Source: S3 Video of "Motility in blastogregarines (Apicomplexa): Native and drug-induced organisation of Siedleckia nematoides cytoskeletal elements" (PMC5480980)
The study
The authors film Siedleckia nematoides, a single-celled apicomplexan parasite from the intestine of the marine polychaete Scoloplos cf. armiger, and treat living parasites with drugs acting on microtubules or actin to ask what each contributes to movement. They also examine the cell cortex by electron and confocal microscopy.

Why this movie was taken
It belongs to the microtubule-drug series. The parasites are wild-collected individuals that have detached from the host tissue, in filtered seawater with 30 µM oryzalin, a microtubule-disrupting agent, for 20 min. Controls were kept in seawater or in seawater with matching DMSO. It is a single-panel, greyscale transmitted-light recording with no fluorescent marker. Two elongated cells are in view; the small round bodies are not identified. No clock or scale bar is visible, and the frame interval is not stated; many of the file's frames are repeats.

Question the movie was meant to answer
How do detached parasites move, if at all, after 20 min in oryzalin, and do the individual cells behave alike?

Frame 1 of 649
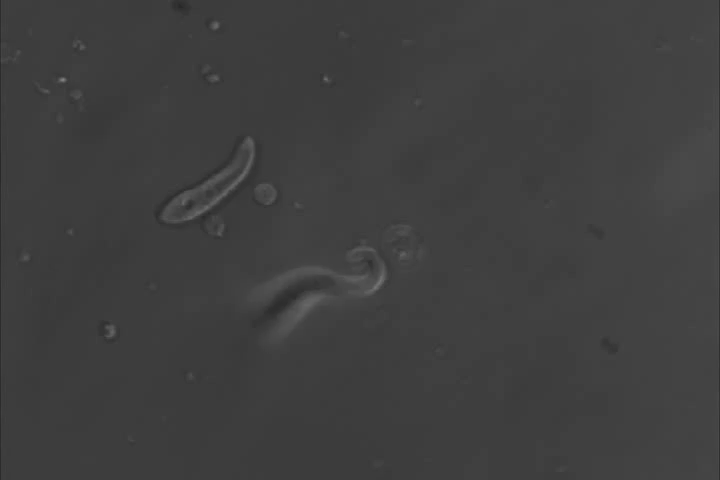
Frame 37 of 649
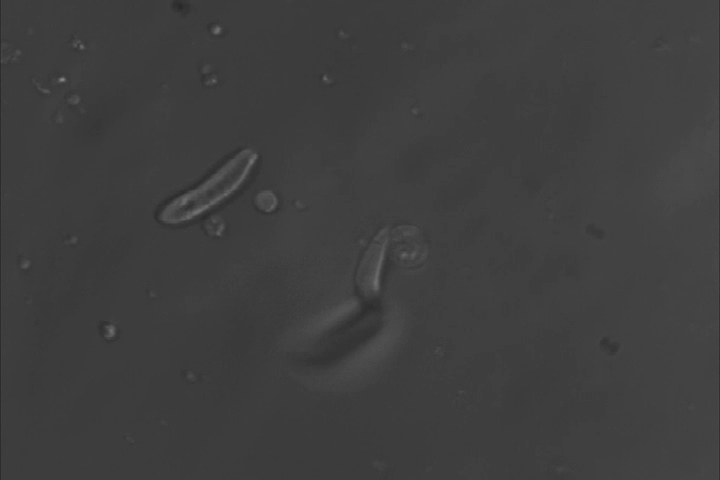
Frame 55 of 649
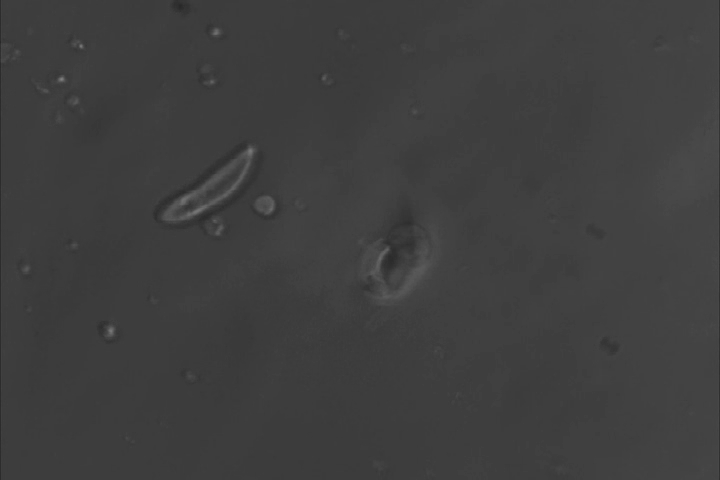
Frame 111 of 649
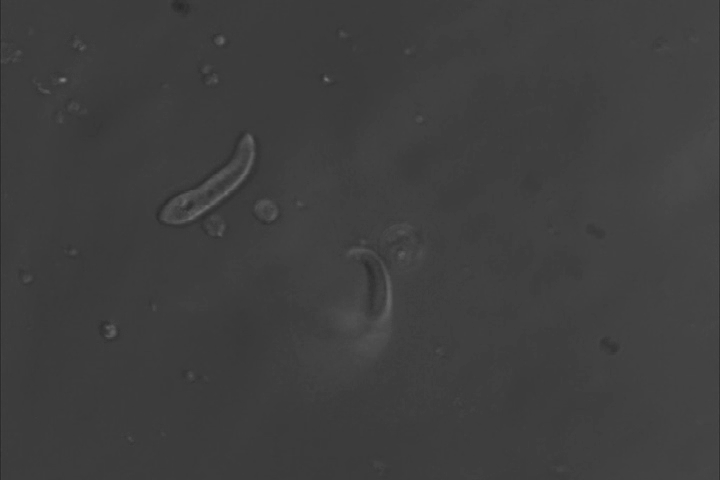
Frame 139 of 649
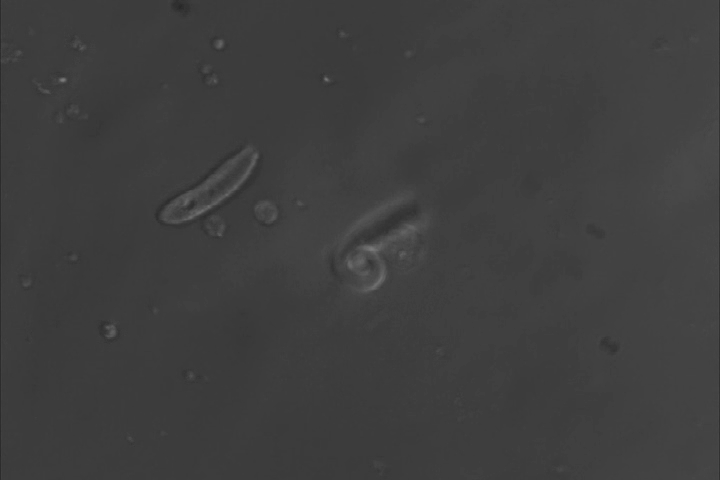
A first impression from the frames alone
The active cell is probably anchored at its narrow half, although classed as detached. Seen: the free part swings through very large angles while the narrow half stays nearly still in many strokes (for example 197-213 and 460-475), and coils, hooks and U folds all recur in the same small area. Established: inertia is negligible for a cell of this size, so an unattached body that swings one half should counter-rotate its other half. Inference: some external hold, such as glass adhesion, mucus or contact with the round body, probably balances the torque. The tip itself leaves its place during hooks and coils (253, 405), so the hold may lie along the narrow region or be a slack tether. If so, the regular beat is partly set by attachment, and lack of travel in this cell cannot be credited to oryzalin.

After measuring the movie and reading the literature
A "detached" parasite is still held near its tip
In one film of supposedly detached worm-gut parasites in a microtubule drug, the one actively swinging cell moves as if pinned just behind its narrow tip, while two free cells traced in other films swing in the balanced way expected of unattached bodies.

No flow, pull or contact-imaging test exists for this film, so adhesion is inferred, not seen. What is seen concerns one cell.

A cell this small feels almost no inertia (established physics). If loose, swinging one part must turn the other, and its centre barely shifts. In S3 the only active cell (1 of 1; 2 of 2 strokes; 17 of 17 traced images) does otherwise. Every midline passes within 6.3 px of one spot, 5-15% of body length behind the narrow tip. The blunt part sweeps 0.43 and 0.80 body lengths; a free body making the same shapes would move it 0.05 and 0.11. Five-pixel tracing errors do not close that gap. The narrow part should have turned by -32 and -64 degrees; it turned by -2 and +33.

The same test recognises both outcomes. Unbalanced motion is 0.95 in a cell visibly attached to host tissue, 0.20-0.39 in two free cells (S2, S8), and 0.87 and 0.92 here. Automated centroid wander agrees: 0.234 body lengths here, 0.143 for the attached cell, 0.032-0.061 for five detached cells, and an intermediate 0.098 for a sixth, drug-free cell. None of the six is clearly held.

Several results cut the other way. Small travel of the narrow half, the first reader's main cue, is also predicted for a free cell. With tracing error, stroke A's imbalance (0.73-0.87) meets the free range (0.30-0.73). Extra drag of 20-fold or more on the narrow part, as from near-contact with glass, brings the imbalance inside that range. Traces are two-dimensional and manual.

A hold just behind the tip remains the best explanation, about 85% likely. Its anchor (glass, mucus, debris or the immobile granular body) is unknown. That it shapes the beat is untested. Lack of travel does not need it: a free drug-free cell also barely travels.

The paper uses this cell as its example of drug-linked "oscillating movement". Table 3 does not separate held from free cells, and Figs 1, 5 and 7 show no substrate hold. In this film, drug and hold are confounded; the paper's tables rest on other cells too and are not overturned.

The nearest known behaviour is "waving" of malaria sporozoites on one attached end (PMC8557484). What is new is one blastogregarine, labelled detached, that fails a force-balance test. It may be chance sticking. Gentle flow on non-stick glass, with and without drug, would decide.

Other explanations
(a) Wall drag on a narrow part close to glass, about 0.10: 5x extra drag leaves imbalance 0.72/0.83, 10x 0.64/0.77, 20x 0.57/0.71, 50x 0.55/0.62. At 20x and above the values lie inside the free cells' tracing-error range, so very high drag is not excluded; a contact that tight is close to a hold.
(b) Free and balanced, with counter-motion hidden in depth, about 0.04: the projected force must still balance, yet the projected centroid swings 0.24-0.40 and 0.40-0.62 L, against 0.02-0.26 L in S2 and S8.
(c) Background flow alone, about 0.03: a nearby free body drifts about 100 px mostly one way while the rear swings both ways.
(d) Heavier blunt end: raises the imbalance to 0.94-0.98, so not a rescue.
(e) Stage drift or repeated frames: excluded by fixed dust and use of new images.
(f) Granular body versus glass as the anchor: cannot tell.

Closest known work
Nearest: PMC8557484 (opened), Plasmodium sporozoite "waving": attached at one end to the substrate while the body moves around. Same: an isolated apicomplexan pivoting on an end attachment. Differs: small gliding zoite, recognised adhesins, no drug. Left as new: one large blastogregarine, labelled detached and in oryzalin, that fails a force-balance test.
PMC5480980 (source, opened): same cell; oscillation reported, hold not.
PMC8303630 (passages): S. nematoides mucron with rhoptries and putative micronemes for host attachment; no passage found on detached cells sticking.
PMC5669490 (passages): free Selenidium coil with the anterior end at the spiral centre; no anchorage test.
PMC11500723, PMC8450007: seen in search only, not opened.

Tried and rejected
Hold along the whole narrow half: replaced by a site at 5-15% of length. "Narrow half barely travels" as proof: rejected, because a free body predicts the same small travel (0.07/0.11 L). Narrow-part angle range as proof: rejected; only the direction and net angle differ. Closest common point alone: not diagnostic. Satellite dot as anchor marker: 18 of 67 matches. Loose-body tether: granular body immobile. S4 detached cell: not traced (out of plane), centroid only. Beat period: no clock. A check failed on a script error and was rerun as 41. Searches found nothing closer.

